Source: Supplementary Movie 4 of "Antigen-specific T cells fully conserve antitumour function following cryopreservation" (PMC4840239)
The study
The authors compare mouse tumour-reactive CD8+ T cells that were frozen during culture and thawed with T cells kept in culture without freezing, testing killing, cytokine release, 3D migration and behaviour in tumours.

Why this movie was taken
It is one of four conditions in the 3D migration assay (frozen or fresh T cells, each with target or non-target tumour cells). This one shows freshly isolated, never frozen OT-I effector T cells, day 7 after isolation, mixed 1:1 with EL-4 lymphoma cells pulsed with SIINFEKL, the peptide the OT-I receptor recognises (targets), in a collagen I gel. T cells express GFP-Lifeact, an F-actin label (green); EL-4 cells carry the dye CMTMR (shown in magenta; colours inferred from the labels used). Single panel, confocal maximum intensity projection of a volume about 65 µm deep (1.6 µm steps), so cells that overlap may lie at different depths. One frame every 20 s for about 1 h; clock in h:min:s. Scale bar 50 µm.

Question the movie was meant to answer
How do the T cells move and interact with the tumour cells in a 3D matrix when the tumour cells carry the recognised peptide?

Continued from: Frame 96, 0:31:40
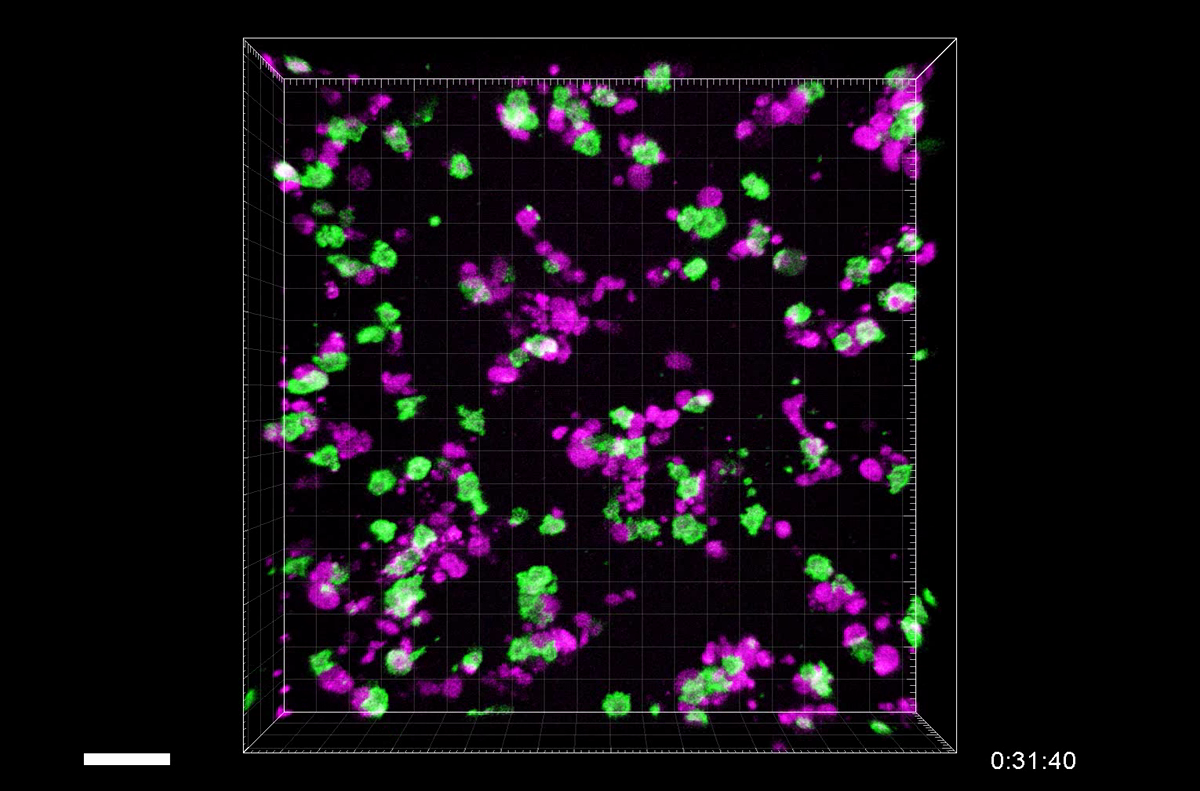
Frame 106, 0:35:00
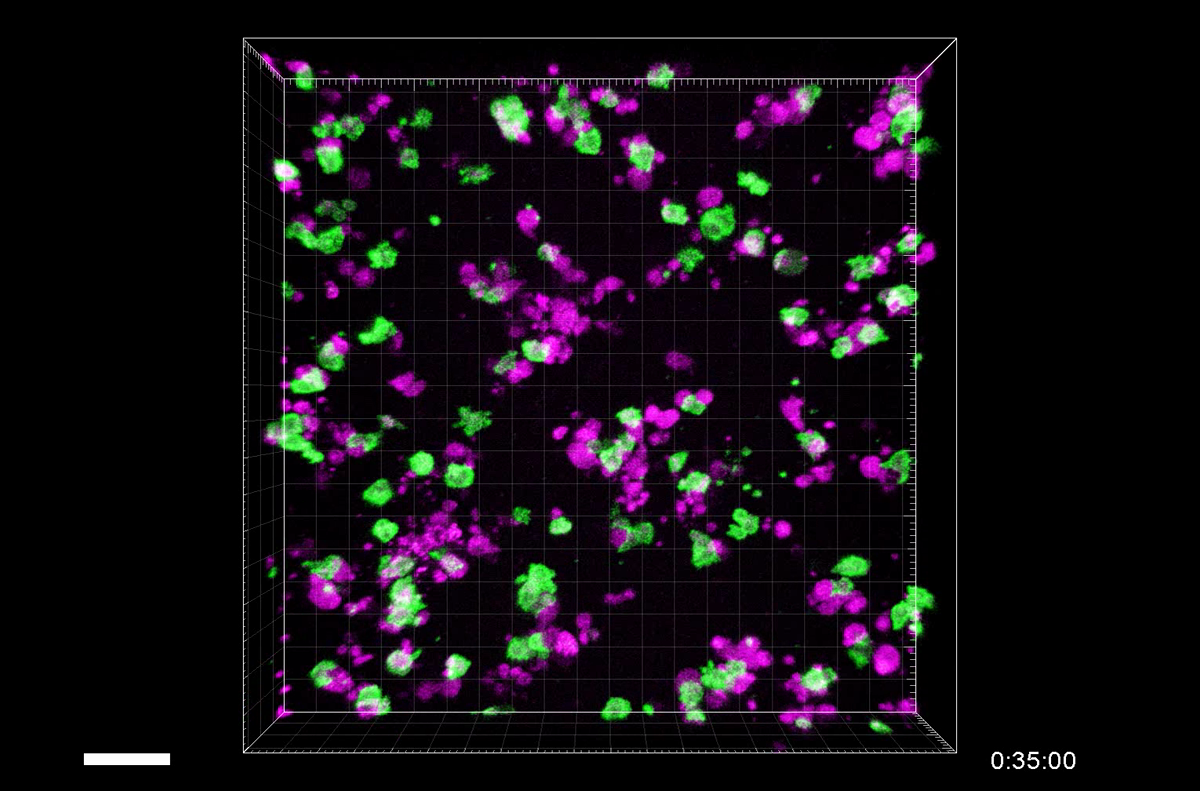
The T cells are again trading searching for contact, and fast crawling often ends beside a target. Above and left of the largest cluster, a T cell elongates and advances at about 10 µm per minute until it lies against a dim EL-4 group, showing that strong protrusive motility persists amid antigen. A fainter T cell follows toward the same group at about 12 µm per minute with a CMTMR-labelled body at its front, so it is carrying target-derived material. The T cell that had passed through the largest cluster draws in its trailing end and rounds up near an EL-4 cell; this could be a receptor-triggered stop, but a nearby T cell is also round without an obvious target.

On the right, a T cell leaves an EL-4 group at roughly 6 µm per minute, while the central cluster's T cells spread over their targets and hold.

As T cells withdraw from the largest cluster's upper part, many small CMTMR bodies are exposed where they sat. They lay under the T cells before, so this is uncovering; whether these T cells made the debris is not shown.

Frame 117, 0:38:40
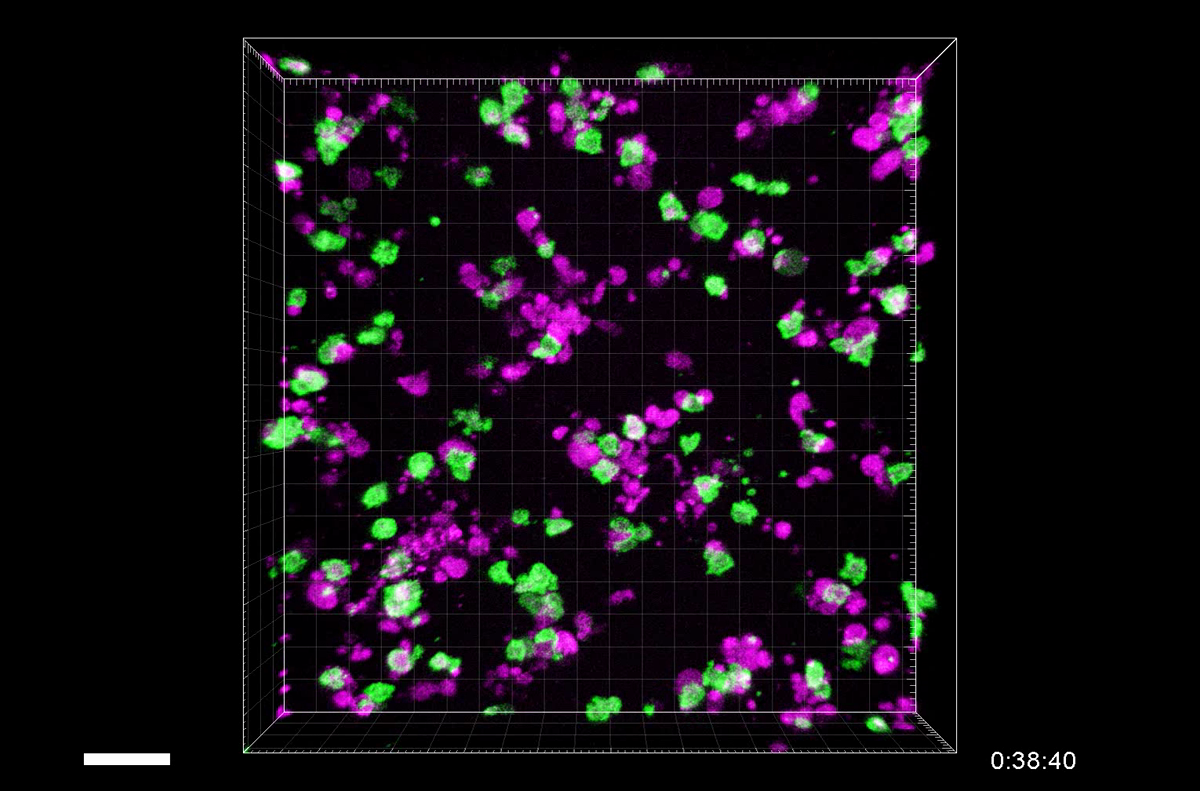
Antigen contact is again arresting one T cell while another leaves its target. The T cell that rounded up above the largest cluster after crawling through it now moves onto the adjacent EL-4 cell and spreads over it with a lobed, Lifeact-rich edge. This supports my suggestion of a receptor-triggered stop, since its round neighbour without an obvious target stays round, though overlap in depth remains possible.

At the largest cluster's lower right edge, a T cell overlying an EL-4 cell slides off and crawls to the T-cell group beside it at roughly 8 µm per minute. Its former target stays round and dye-filled, so any lethal damage is not yet visible.

On the right, T cells gather into a cup against an EL-4 cell, while the central cluster's T cells reshape but hold. In the upper right centre, a T cell leaves small EL-4 bodies, reaches another small CMTMR body that had lain still in the gel, becomes compact on it and then moves off with it. The T cell has therefore picked up existing target debris.

Left of the central cluster, a dim T cell stays in place and grows short knobs on all sides, without a front or rear. This looks like blebbing rather than crawling, and may be early cell death.

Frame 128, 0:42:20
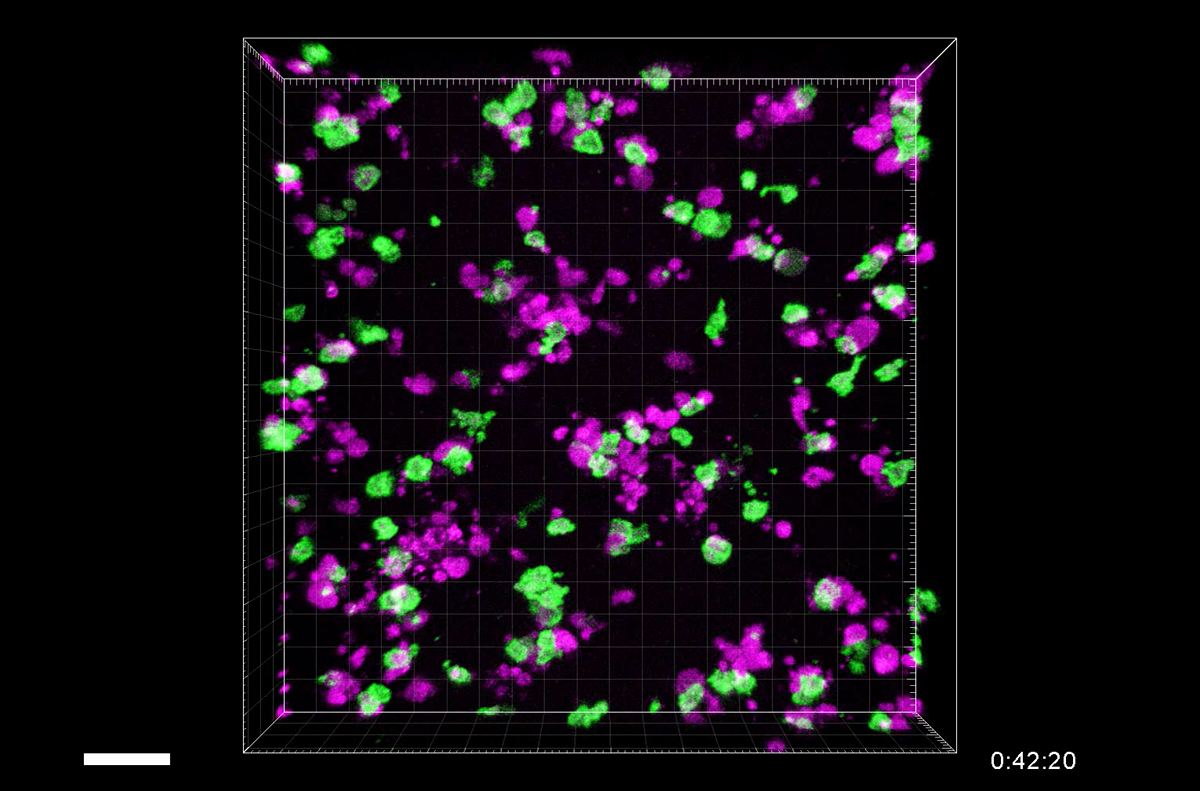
Recognition-like arrest and release are happening side by side here. In the upper left, a T cell crosses about 12 µm onto a dim EL-4 cell within roughly 80 s and then stays over it. At the lower middle, an irregular T cell rounds up over CMTMR-labelled material and holds there. Both fit receptor-triggered stopping and spreading, though stacking in depth could mimic either overlap.

The cup I described on the right was brief: one T cell pulls away at about 5 µm per minute, drawing out a narrow Lifeact-positive tail, probably a rear still attached. Another T cell stays against that EL-4 cell, which remains visibly intact and dye-filled.

The T cell that picked up a small CMTMR body elongates and crawls at about 7 µm per minute, with the body at its leading end and a thin rear behind. A T cell can therefore push debris ahead of it while keeping its polarity. The central cluster's T cells keep reshaping in place, and no EL-4 cell clearly breaks apart, so killing remains unproven.

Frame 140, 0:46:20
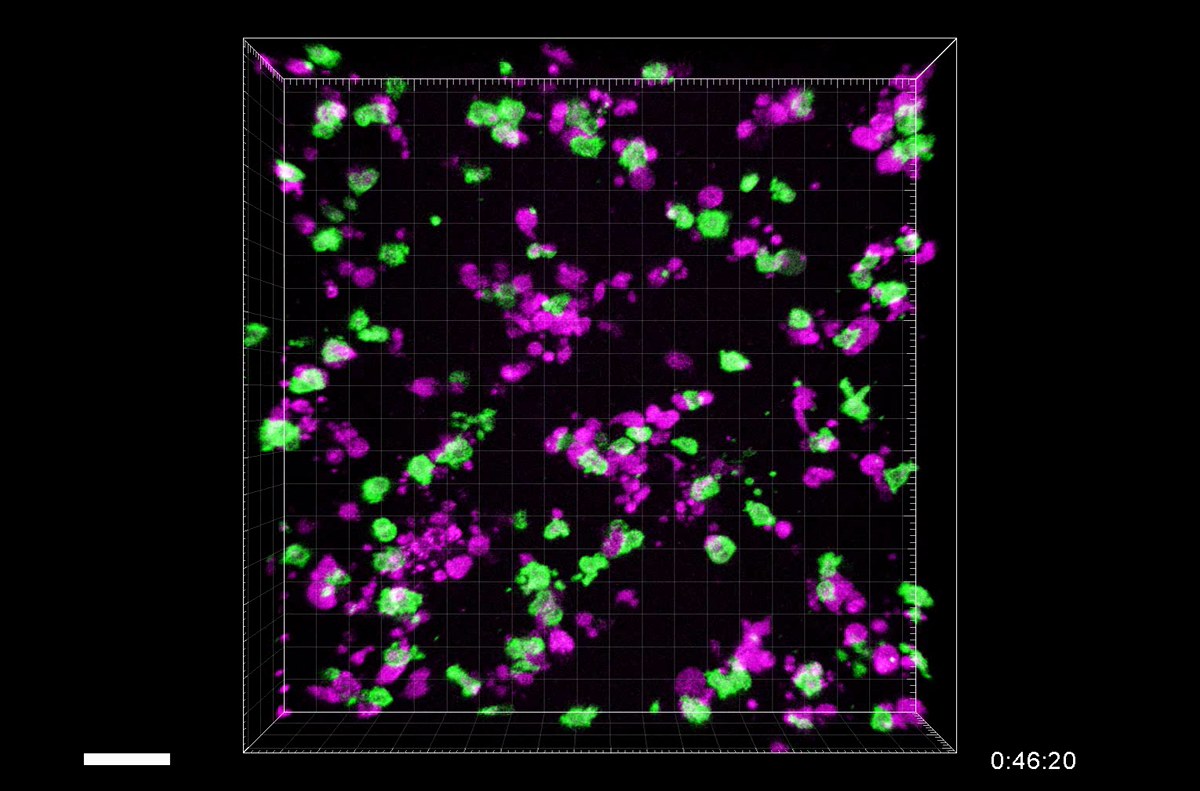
Searching and holding continue side by side, and T cell–T cell encounters again redirect some cells. On the right, the T cell that was drawing out a tail meets the lone T cell beside it; by 0:46:20 they form one compact body with several blunt protrusions, though overlap in depth could mimic contact. In the lower middle, a T cell breaks from a T-cell group and crawls at about 7 µm per minute toward an EL-4-bound T cell, stopping just short.

The T cell carrying a small CMTMR body covers about 22 µm and broadens at its new position, the body still on its leading side. Near the bottom, another T cell advances with a CMTMR body at its front, so carrying target material is not peculiar to one cell.

Left of the central cluster, the knobbed dim T cell separates into distinct Lifeact bodies in place, as expected of a dying, blebbing cell rather than one changing depth.

Near the bottom, a T cell slides partly off an EL-4 cell, which remains round, while another on the lower right stretches upward over its target, or a second T cell emerges there. The central cluster still holds its T cells, and no target visibly breaks apart.

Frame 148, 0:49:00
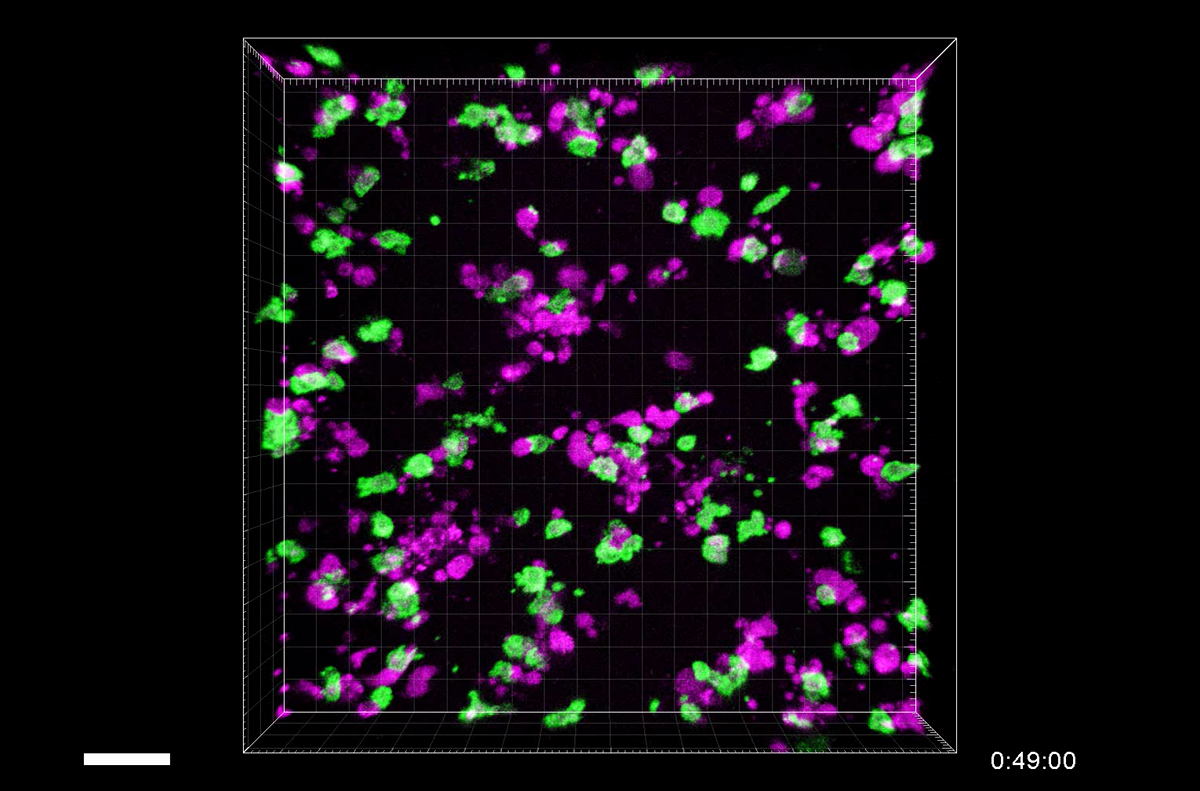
Searching T cells are joining engaged ones, and a contact can persist while its target moves. At the left edge of the central cluster, an EL-4 cell shifts outward by about 15 µm, mostly in the first half of the interval, with a T cell against its inner side. The T cell may push or be towed, or the EL-4 cell may be migrating itself. The cluster's other T cells mostly hold.

In the lower middle, the T cell that had stopped just short reaches the EL-4-bound T cell, draws in its rear and helps form a cup around the target. In the upper right, a T cell leaves a dim T cell and settles over an EL-4 cell, consistent with recognition.

The upward stretch I noted at the lower right was a second T cell: it leaves at about 6 µm per minute while its partner stays. The lone T cell still carries its CMTMR body, strengthening the carried-material reading. Another T cell slides off small CMTMR bodies, but no intact target visibly fragments.

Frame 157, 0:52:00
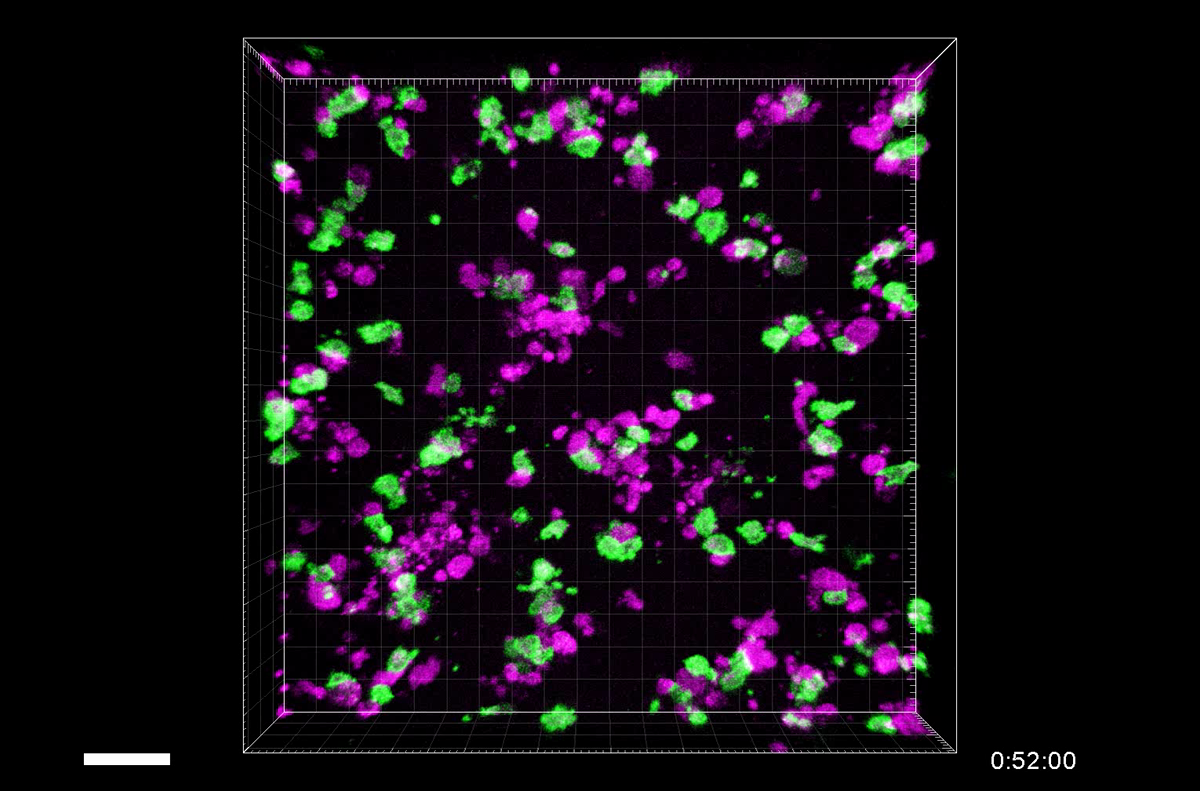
T cells are now moving their hold from one target to the next as well as keeping it, while the fastest cell is one that has left its target. In the central cluster, a T cell slides about 10 µm onto the larger neighbouring EL-4 cell, consistent with serial engagement without leaving the group.

Just left of that cluster, the T cell–EL-4 pair that had shifted outward stays together as it reorients, its target swinging from beside the T cell to below it. The contact is therefore adhesive enough to survive movement, although which cell drives it is still unclear. The cup in the lower middle also persists.

At the left margin, a slender T cell separates from an EL-4-bound T cell and crawls at roughly 10 µm per minute; its partner stays on the target. On the right, a lone T cell covers about 14 µm, then stops against a T cell beside an EL-4 cell, so contact with another T cell may also pause it. No intact target visibly breaks apart.

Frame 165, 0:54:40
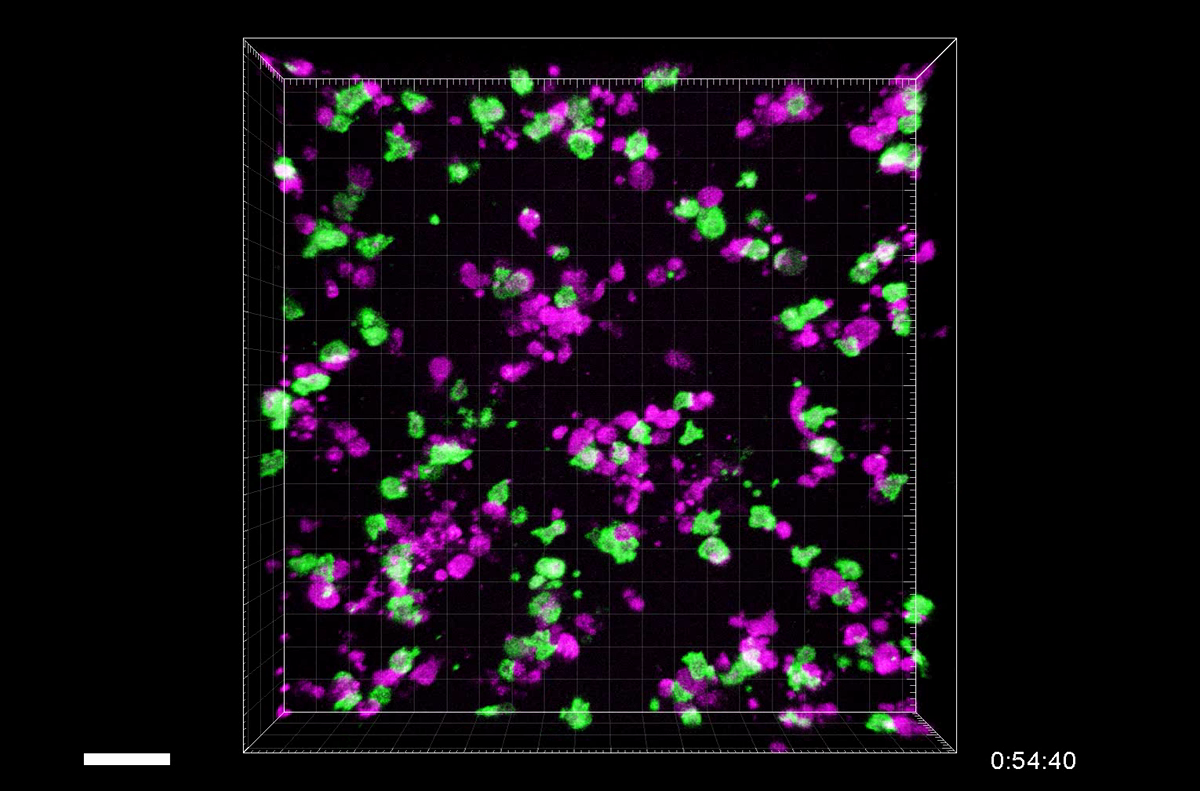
Contacts are now being carried as well as held: just left of the central cluster, the T cell–EL-4 pair travels together about 22 µm toward the largest cluster. The EL-4 cell leads and the T cell follows, tapering to a thin rear on the side away from its target. The T cell is therefore polarised toward the EL-4 cell, as a crawling T cell would be if it pushed its target ahead. EL-4 cells without a T cell have barely moved in this gel, so pushing is the better reading, although towing by a motile target remains possible. Either way, adhesion outlasts movement at about 8 µm per minute.

Searching continues beside it. A slender T cell, probably the one that left the left margin, covers about 20 µm in under three minutes, then slows near other T cells. Near the lower right, a T cell pulls off a small EL-4 cell and becomes compact without a target, while another appears against the larger EL-4 cell below, possibly rising from depth.

The lower-middle cup and central cluster's T cells hold. Released targets remain round and dye-filled, so killing is still not shown.

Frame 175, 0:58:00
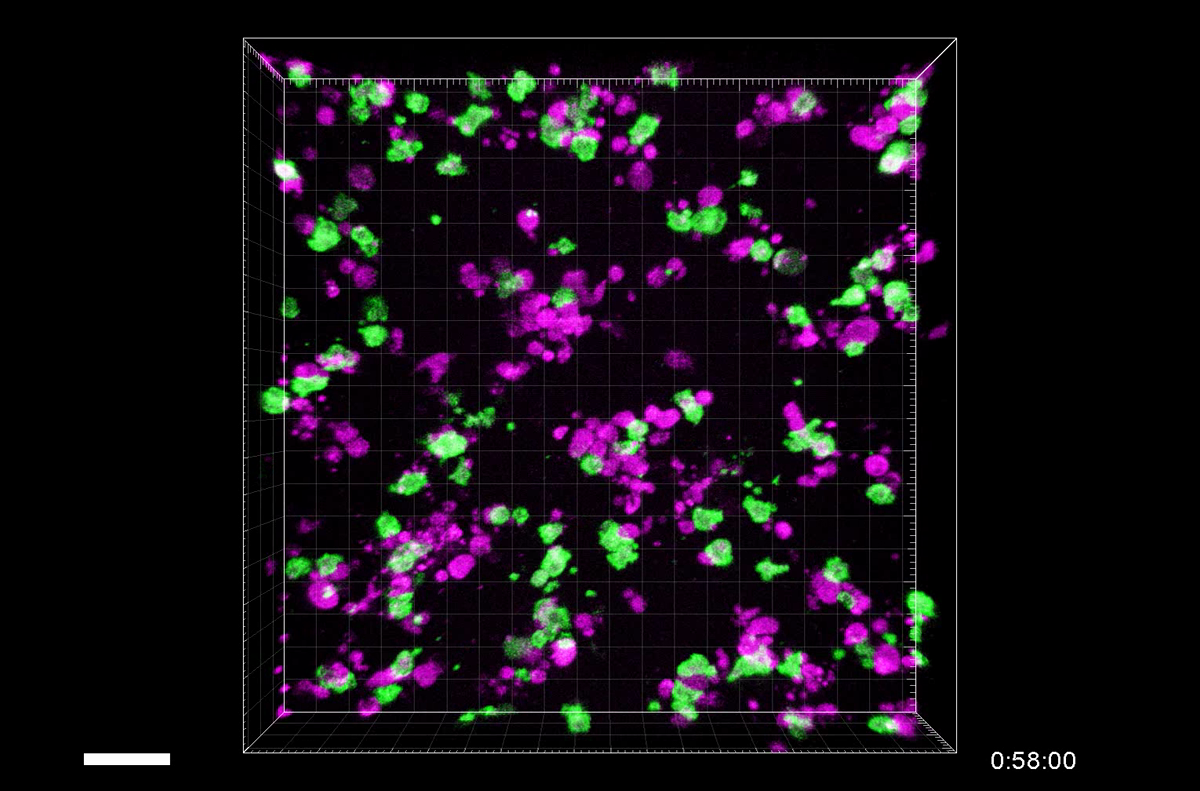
T cells are again trading search for contact, some at new targets and some beside T cells already engaged. In the lower right, a T cell crawls onto a large EL-4 cell in about 80 s, then stays spread over its upper side, consistent with receptor-triggered arrest. At the central cluster's outer end, a lone T cell elongates, reaches a T cell beside an EL-4 cell and forms a compact mass with it. On the right, a T cell slides down the elongated EL-4 group to join its neighbour. Shared targets, local cues or chance could explain both meetings.

The travelling T cell–EL-4 pair slows, and the T cell now overlaps most of its target. An EL-4 cell with no overlying T cell turns from round to angular but stays where it is, so these targets can change shape without travelling.

Other T cells still search: in the upper right, one leaves its partner beside an EL-4 cell at roughly 6 µm per minute, with a small CMTMR body at its front. Target material is thus carried off by a T cell here too. No target visibly breaks apart.

